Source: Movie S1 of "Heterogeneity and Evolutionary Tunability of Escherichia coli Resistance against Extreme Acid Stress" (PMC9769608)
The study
The authors examine how individual E. coli cells express gadE, which encodes the main activator of a set of acid-resistance genes, and how this expression and acid resistance relate and evolve.

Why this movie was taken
It follows a clonal population of E. coli MG1655 gadE-msfGFP growing as a single layer in a microfluidic chamber in AB medium. The medium is switched to acidified AB medium (HCl, pH 3) for 15 min, then back to neutral AB medium. Three panels, left to right: phase contrast; msfGFP (green, reporter of gadE expression, the gene for msfGFP being placed directly downstream of gadE); propidium iodide (red, present throughout, used to stain cells that do not survive). The printed label gives time (apparently h:min, 00:00 to 04:00) and medium pH; images were taken every 3 min. The chamber connects to a flow channel. No scale bar is visible in the frames supplied.

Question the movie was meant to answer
Is a cell's gadE reporter signal just before the acid shock related to whether that cell survives and grows afterwards?

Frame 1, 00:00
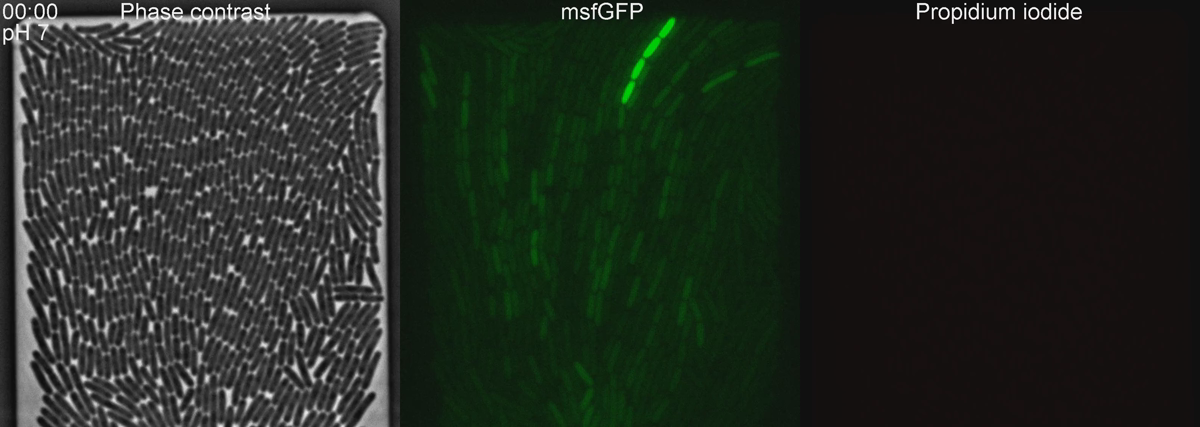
A clonal layer of *E. coli* fills the chamber at pH 7, and before any acid arrives its genetically identical cells already differ strongly in gadE expression. Most cells carry only faint msfGFP, but one end-to-end file of about four cells near the closed end is far brighter, with a few other files intermediate. Rods stay in line after dividing, so the bright file is probably one family that inherited a recent burst of expression. msfGFP is typically stable and lost mainly by dilution through growth, so its level reflects past as well as present gadE activity.

From other work, GadE switches on the glutamate decarboxylases GadA and GadB, which consume cytoplasmic protons, the GadC antiporter, which exchanges glutamate for GABA, and the periplasmic acid chaperones HdeA and HdeB. Cells already holding these proteins could be protected when pH falls too fast for new synthesis. The 15 min at pH 3 will test that, with regrowth marking survivors.

No cell is detectably stained by propidium iodide, which enters and binds nucleic acid once the envelope is breached. Together with the intact, phase-dark rods, this indicates a population with sound membranes. Growth itself cannot be judged from one frame.

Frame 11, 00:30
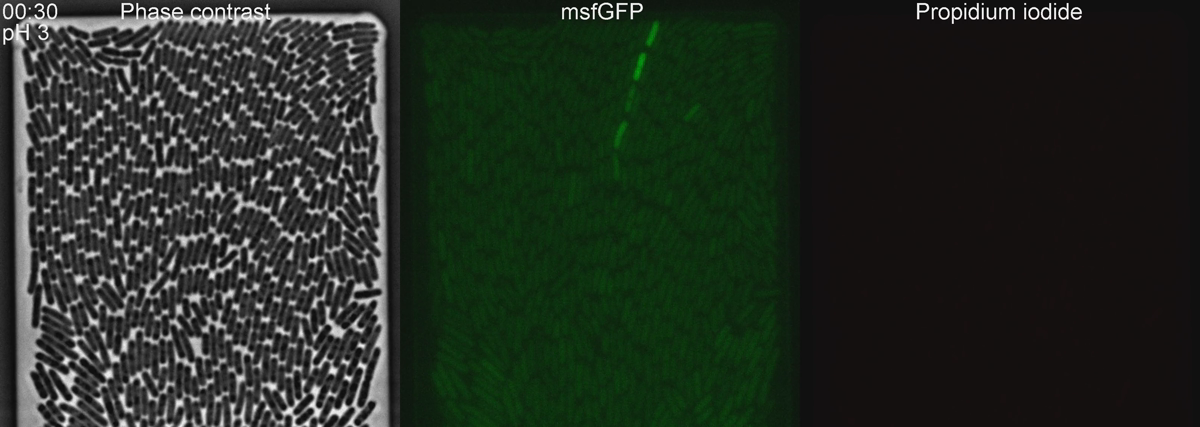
Acid has now reached the cells' interior, and msfGFP temporarily stops being a clean readout of gadE. At pH 7 the population was growing: the bright file lengthened toward the open end by about a third in 21 min, a doubling time near 50 min, and files slid past one another. Just after the switch to pH 3 cells still looked nearly normal, but by 00:27-00:30 rods across the chamber are shrunken and darker in phase, with wide gaps between them. They have probably lost water and turgor while acidified cytoplasmic proteins condense, and expansion appears to have stopped.

Most files fade into a nearly uniform haze and the bright file dims within one frame, too fast for dilution in non-growing cells. Protons probably quench the fluorophore, since superfolder GFP has a pKa near 6.9 (PMC12535197), though proteolysis is not excluded. Bright-file neighbours now differ sharply; the display ceiling may have hidden earlier differences, but a nearby intermediate pair, born from one division about 15 min before the acid and equally bright until then, also splits into one visible and one faded sister. Such cells perhaps hold internal pH unequally. Pre-shock gadE levels must therefore be taken from pH 7 frames.

Propidium iodide still marks no cell clearly, so envelopes seem largely unbreached, but this does not show viability.

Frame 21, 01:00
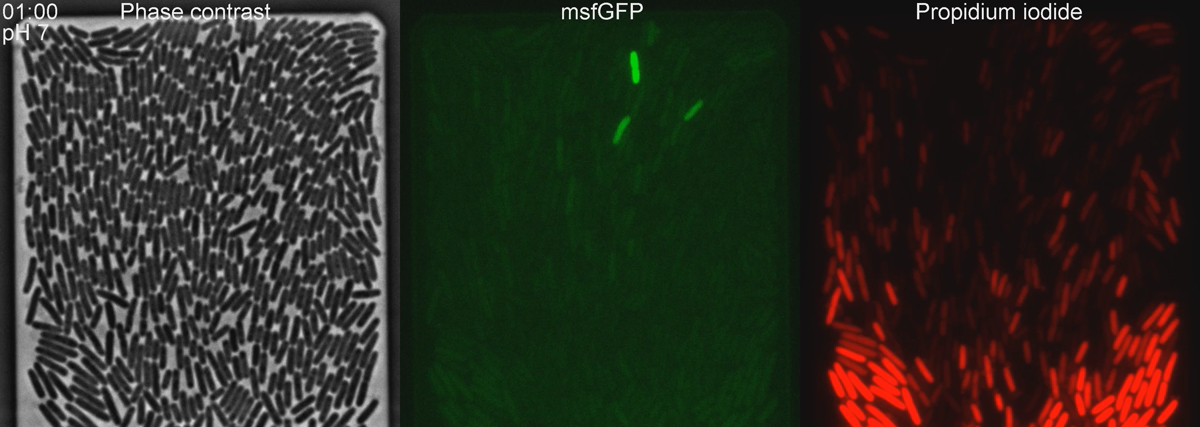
Neutral medium is separating cells that can restore their interior from many whose envelopes fail. Although the label returns to pH 7 at 00:39, the cells remain shrunken and grainy, probably with condensed cytoplasm, until 00:51. By 00:54 nearly all have re-swollen, so neutral medium probably reached them late and water rushed back. The shrunken state lasted about 24 min, so these cells may have been in acid longer than the labelled 15 min.

In that same step msfGFP rebounds in three cells: two from the bright file and one from the nearby intermediate pair, whose equally bright sister stays dim. This is too fast for new synthesis and favours reversible proton quenching over proteolysis. Other bright-file members also stay dim, including one bright at 00:30; they may still be acidic inside, or have lost or denatured their msfGFP.

Propidium iodide entry began before neutralisation, faintly by 00:33, and intensifies after re-swelling, strongest near the open end. Those cells may have met harsher acid, or taken up most of the dye before it reached deeper ones. Weak staining therefore does not prove survival. The three msfGFP-bright cells are not strongly stained, but sustained growth is not yet evident.

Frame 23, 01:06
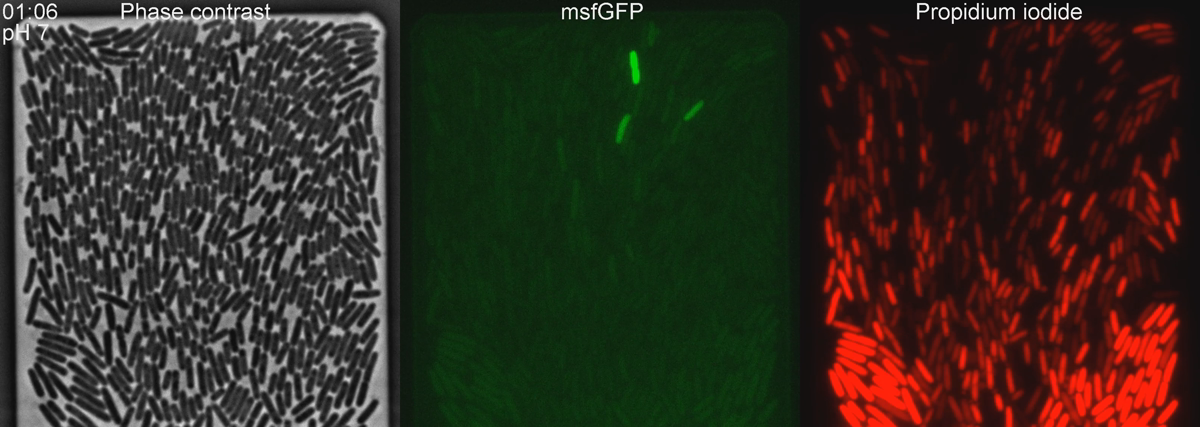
Envelope failure is now showing up deep in the chamber, while nearly all the population remains arrested. Propidium iodide rises steadily from 01:00 to 01:06, mostly in cells that were already faintly stained, with more cells becoming detectable toward the closed end. This gradual rise suggests that dye seeps through leaky membranes and accumulates on nucleic acids. Many of these cells were therefore probably damaged earlier, and the staining time is not their time of death.

Strongly stained cells near the open end may still be using up dye, but supply cannot be the whole explanation: immediate neighbours at the same depth differ markedly, so their permeability probably differs too. Stained cells keep their rod shape, presumably held by the peptidoglycan wall, so there is no widespread lysis.

The three msfGFP-bright cells still hold most of their signal and remain without strong staining, consistent with retained cytoplasm and a restored internal pH. The one nearest the closed end is phase-darker than its paling neighbours and about a tenth longer than just after re-swelling. It has only regained its pre-acid length, so this may be recovery of volume or the first growth. The intermediate-file cell is also phase-darker than most neighbours but is not lengthening. Many msfGFP-dim cells are also weakly stained, so survival is still undecided.

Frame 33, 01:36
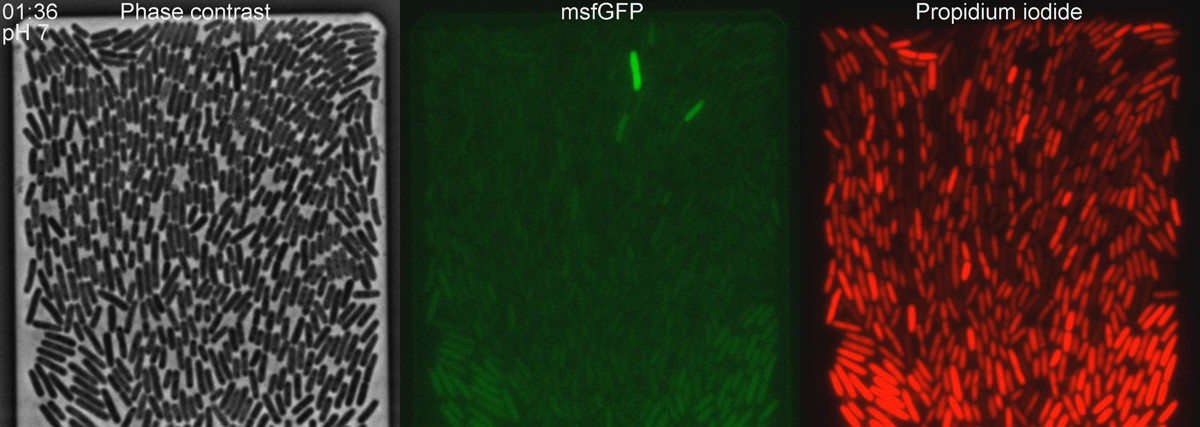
The three cells that recovered their msfGFP are now diverging, so recovery after neutralisation did not guarantee survival. The cell nearest the closed end lengthens by almost a fifth beyond its pre-acid size, stays phase-dark and shows no strong propidium iodide staining, so it kept its cytoplasm and has begun to grow. Its former file-mate fails: from 01:06 its msfGFP falls by more than half over about 25 min, while propidium iodide climbs in parallel and is strong by 01:24-01:27. Its envelope has probably become leaky enough to lose msfGFP as dye enters, although bound dye could also quench some msfGFP. The third, from the intermediate pair, keeps a steady msfGFP signal, stays phase-dark and takes up less dye than its neighbours, but does not visibly elongate. It looks sealed but dormant.

Elsewhere, slow dye entry has made many more cells detectable up to the closed end, while a few jump in brightness between frames. This suggests both gradual leakage and late, abrupt envelope failure in previously tighter cells.

Cells that stain suddenly gain only a little in the msfGFP panel, so dye bleed-through is small. The slow rise in that panel among strongly stained cells near the open end is more likely autofluorescence, because such damaged cells are unlikely to be inducing gadE.

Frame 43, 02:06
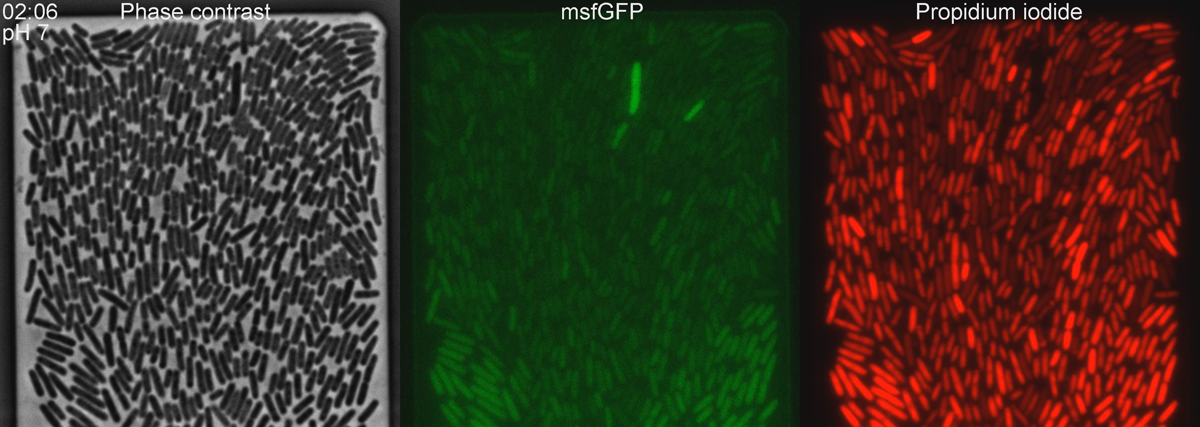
One cell is now plainly growing while almost all its sisters stay arrested. The msfGFP-bright cell nearest the closed end lengthens by about a third over 30 min, without visible division, and excludes propidium iodide, showing a sealed envelope and working wall synthesis. It pushes toward the open end and displaces the dead rods in its path, including its stained former file-mate. Its msfGFP dims as it elongates, as expected if growth dilutes stable protein with little new synthesis.

The third msfGFP-bright cell behaves differently: it holds its signal above the surroundings, hardly changes length and still takes up much less dye than its neighbours. It has kept its envelope and contents without yet resuming clear growth. Its steady signal under the same illumination also argues against bleaching as the reason the growing cell dims.

Dye continues to enter cells at mid-depth, some abruptly, while the displaced file-mate and the strongly stained cells near the open end lose propidium iodide signal. Dye may be redistributing to newly permeable cells, bleaching, or losing its nucleic acid targets. The signal in the msfGFP panel keeps rising in those open-end cells as their propidium iodide falls, which is the opposite of bleed-through and supports autofluorescence of damaged cells.

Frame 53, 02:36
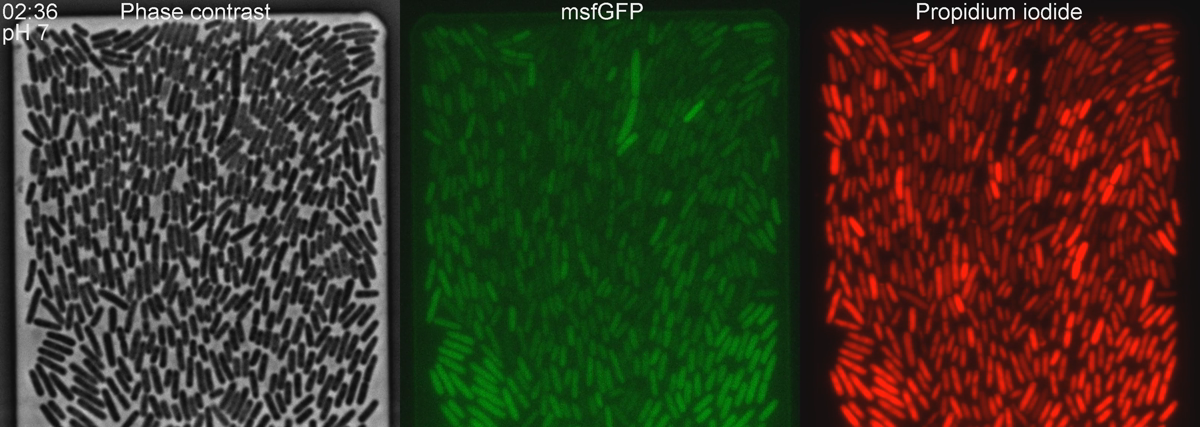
The surviving cell has regained full growth: it nearly doubles in length in this half hour, against one-third in the last, a doubling time of about 35 min and at least as fast as its file grew before the acid. It remains a dark gap in the propidium iodide panel. It reaches about three times its pre-acid length before a clear constriction appears near mid-length by 02:33-02:36, so elongation has resumed well ahead of division. As its tip meets the packed dead rods, the cell bends and turns its stained former file-mate aside.

Its msfGFP above the surroundings falls by about half as its length doubles, while the third msfGFP-bright cell, under the same illumination, stays steady. Growth dilution with little new gadE expression explains this better than bleaching.

That third cell still excludes most dye, becomes darker in phase and may be creeping longer, by roughly a tenth. It may be starting to recover, but the change is too small to call growth yet.

The rise in the msfGFP panel now spans arrested cells while the area outside the chamber hardly changes, so display rescaling is unlikely. Because these cells are permeable to dye and not growing, it probably reflects autofluorescence and not gadE induction. Elsewhere individual cells brighten with propidium iodide while others fade, and none clearly elongates.

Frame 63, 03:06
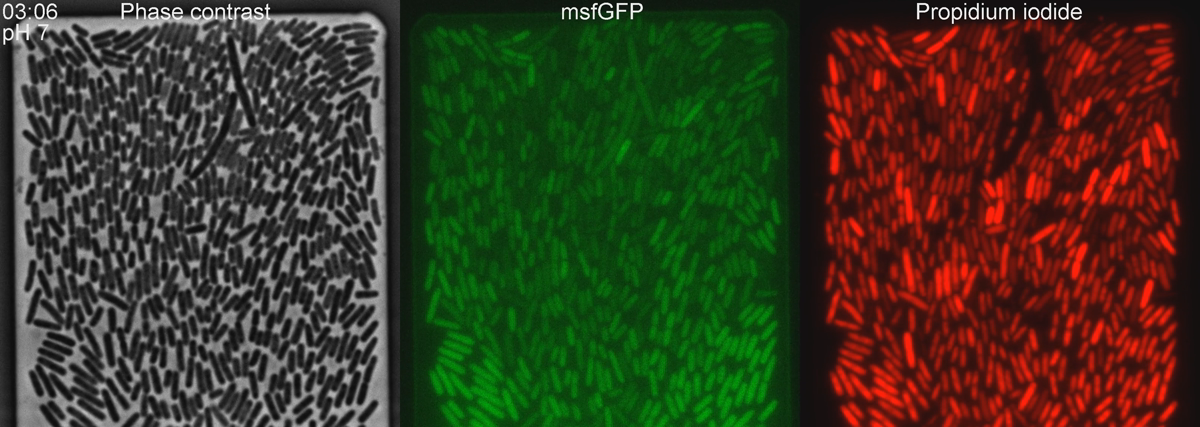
The surviving cell has completed its first division since the acid, and a second cell is now regrowing. By 02:39 the narrowed region has resolved into two daughters, whose facing ends then slide past each other as both elongate against the packed dead rods. Their combined length by 03:06 is roughly double the parent's at 02:36, so growth holds steady at a doubling time near 35 min. Each daughter is already three to four times as long as its arrested neighbours, and the one nearer the closed end constricts again at 03:06. Septation lagged well behind elongation, perhaps because division machinery or chromosomes needed repair. Both exclude propidium iodide.

Their msfGFP has sunk almost to the surrounding level, indicating that growth is diluting the pre-shock reporter with little new gadE expression at pH 7.

The third msfGFP-bright cell now lengthens by about a quarter, stays phase-dark and excludes dye, while arrested rods keep their length. Its msfGFP above the surroundings falls roughly in proportion, as dilution predicts. It therefore survived about two hours with little visible growth after neutral medium reached it.

Several dead rods ahead of the advancing daughter stain abruptly; pushing may have opened weakened envelopes, but rods elsewhere brighten too.

Both survivors carried above-average msfGFP before the acid, but bright file-mates and the second survivor's equally bright sister did not regrow: high gadE expression may help but was not sufficient.

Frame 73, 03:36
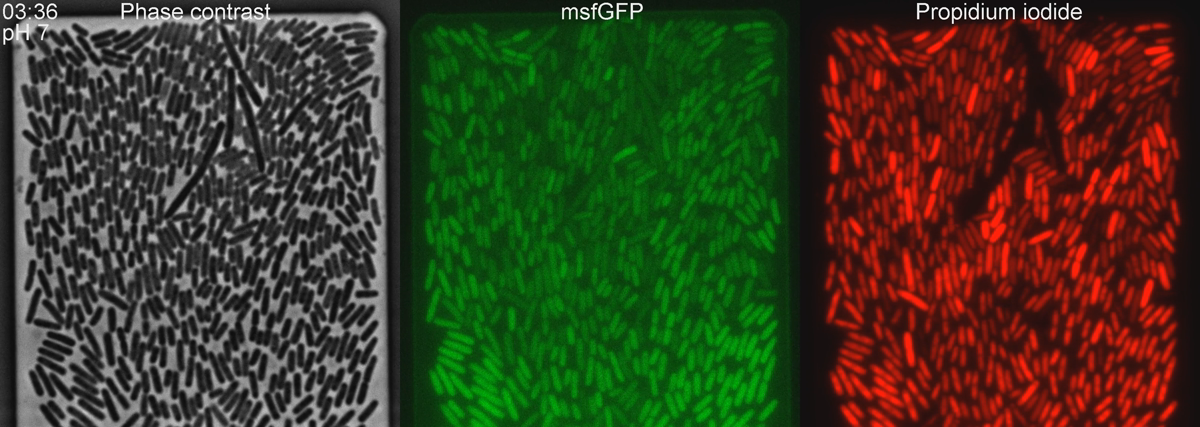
The first surviving lineage has moved from recovery to repeated growth and division, and the second keeps elongating. The daughter nearer the closed end separates into two by 03:09 and its sister by 03:12, giving four long cells. These divisions follow the first by only about 30 to 35 min, close to the time the lineage takes to double in length, so the division delay has lifted. By 03:36 the cell nearest the closed end is constricting again. Combined length rises about 1.8-fold, so growth is fast and steady. The offspring remain several times longer than arrested rods, so divisions have not yet restored normal length.

All four exclude propidium iodide, and their msfGFP stays near background, consistent with continued dilution and little new gadE expression. They have inherited a sealed, growing state while losing the reporter that marked their ancestor.

The second survivor, to the side of the growing branches, lengthens by about 40 percent without dividing. It is phase-dark and dye-excluding, and its msfGFP sinks toward that of its neighbours. It thus repeats the first lineage's sequence of elongation before division, about an hour or more behind.

The first lineage's elongation fans dead rods sideways. Among them is the stained former file-mate, which is turned between the two branches and still shows in the msfGFP panel without growing. No other cell visibly regrows.

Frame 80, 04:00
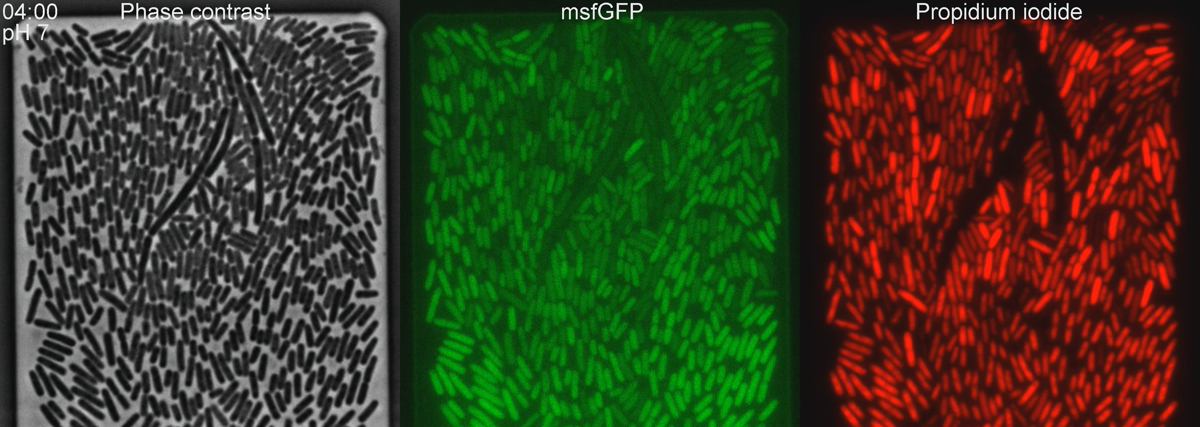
Two lineages are growing at the end of the movie. The first pushes its two branches deeper between the dead rods, whose stained bodies swing aside as the tips pass. Its cell nearest the closed end divides by 03:39, two more divide by 03:51 and the leading one appears to split by 04:00, giving seven or eight cells, many lying side by side. The second survivor lengthens by almost half to about three times its size after the shock, still without visible division. It tilts as neighbours are pushed. Both lineages exclude propidium iodide.

The first lineage's cells now look darker than their dead neighbours in the msfGFP panel, and the second survivor has sunk to about its neighbours' level. Growth has probably diluted the inherited reporter, while dead rods, including the bright one turned between the branches, keep a signal that is probably largely autofluorescence. Final msfGFP-panel level therefore says nothing about protection; only the pre-acid level does.

One survivor came from the brightest pre-shock file and the other from a pair among the brightest of the remaining cells, which fits protection by prior gadE expression. The less bright one resumed growth later, but two lineages cannot establish a dose relation, and slower recoveries could come after 4 h.

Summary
A clonal *E. coli* layer met a sudden acid shock with unequal gadE expression: at 00:00 most cells held little msfGFP, one end-to-end file was very bright and a few others were intermediate. From other work, GadE activates genes for glutamate decarboxylases and periplasmic acid chaperones (PMC2984483), so cells already expressing it could be better prepared. Under acid, cells shrank, growth apparently stopped and msfGFP faded by 00:27–00:30, probably because protons quenched it. Propidium iodide entry began by 00:33. Cells re-swelled only by 00:54, so real exposure may have exceeded the labelled 15 min, and just three strongly regained msfGFP. Dye then entered most of the population over hours, showing widespread envelope failure.

Two of the three regrew. One, from the bright file, was elongating between 01:06 and 01:36, divided by 02:39, formed four cells by 03:12 and seven or eight by 04:00, its total length doubling about every 35 to 40 min. The other, from an intermediate pair, stayed sealed with little growth until about 02:36, then reached about three times its post-shock length by 04:00 without dividing. Both excluded dye, and their msfGFP fell as they grew, consistent with dilution and little new gadE expression.

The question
Partly, and in the direction of protection. Both visibly regrowing lineages came from cells with high pre-shock msfGFP: one from the brightest file, the other among the brightest of the remaining cells. No dim cell visibly regrew. High expression was not sufficient: the other bright-file cells failed, including one that regained msfGFP and then stained by 01:27, and so did the second survivor's equally bright sister. Two survivors cannot give a survival probability or show causation, and both sat near the closed end, where exposure may have been milder. Signal during acid or late in the movie cannot substitute for the pre-shock level, because quenching, dilution and autofluorescence of dead cells alter it.

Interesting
1. Only three cells strongly regained msfGFP by 00:54, and both survivors were among them. One survivor and its sister, born about 15 min before the acid with equal msfGFP, diverged in their first minutes under visible acid stress. The rebound probably reports restored internal pH, so something beyond gadE level may decide who keeps it. Confidence is moderate. Test with a ratiometric pH sensor alongside a constitutive, acid-tolerant red protein.

2. The first survivor reached about three times its pre-acid length before dividing, and the second also elongated without dividing. Acid may have damaged DNA or the division machinery, activating a checkpoint; elongation without division is also known during growth at pH 4.1–4.4 (PMC12607569). The delay is clear, but its cause is a guess from two lineages. Test with FtsZ, nucleoid and SOS reporters, and a *sulA* mutant.

3. Cells near the open end stained first, whereas deeper ones stained gradually or abruptly for hours after neutralisation. Damage may mature slowly, but dye depletion and uneven acid exposure could contribute. The second survivor's long lag also warns that an unstained, non-growing cell is not necessarily dead. Test by mapping acid arrival with a pH dye, varying propidium iodide concentration, using sparse chambers and filming longer.

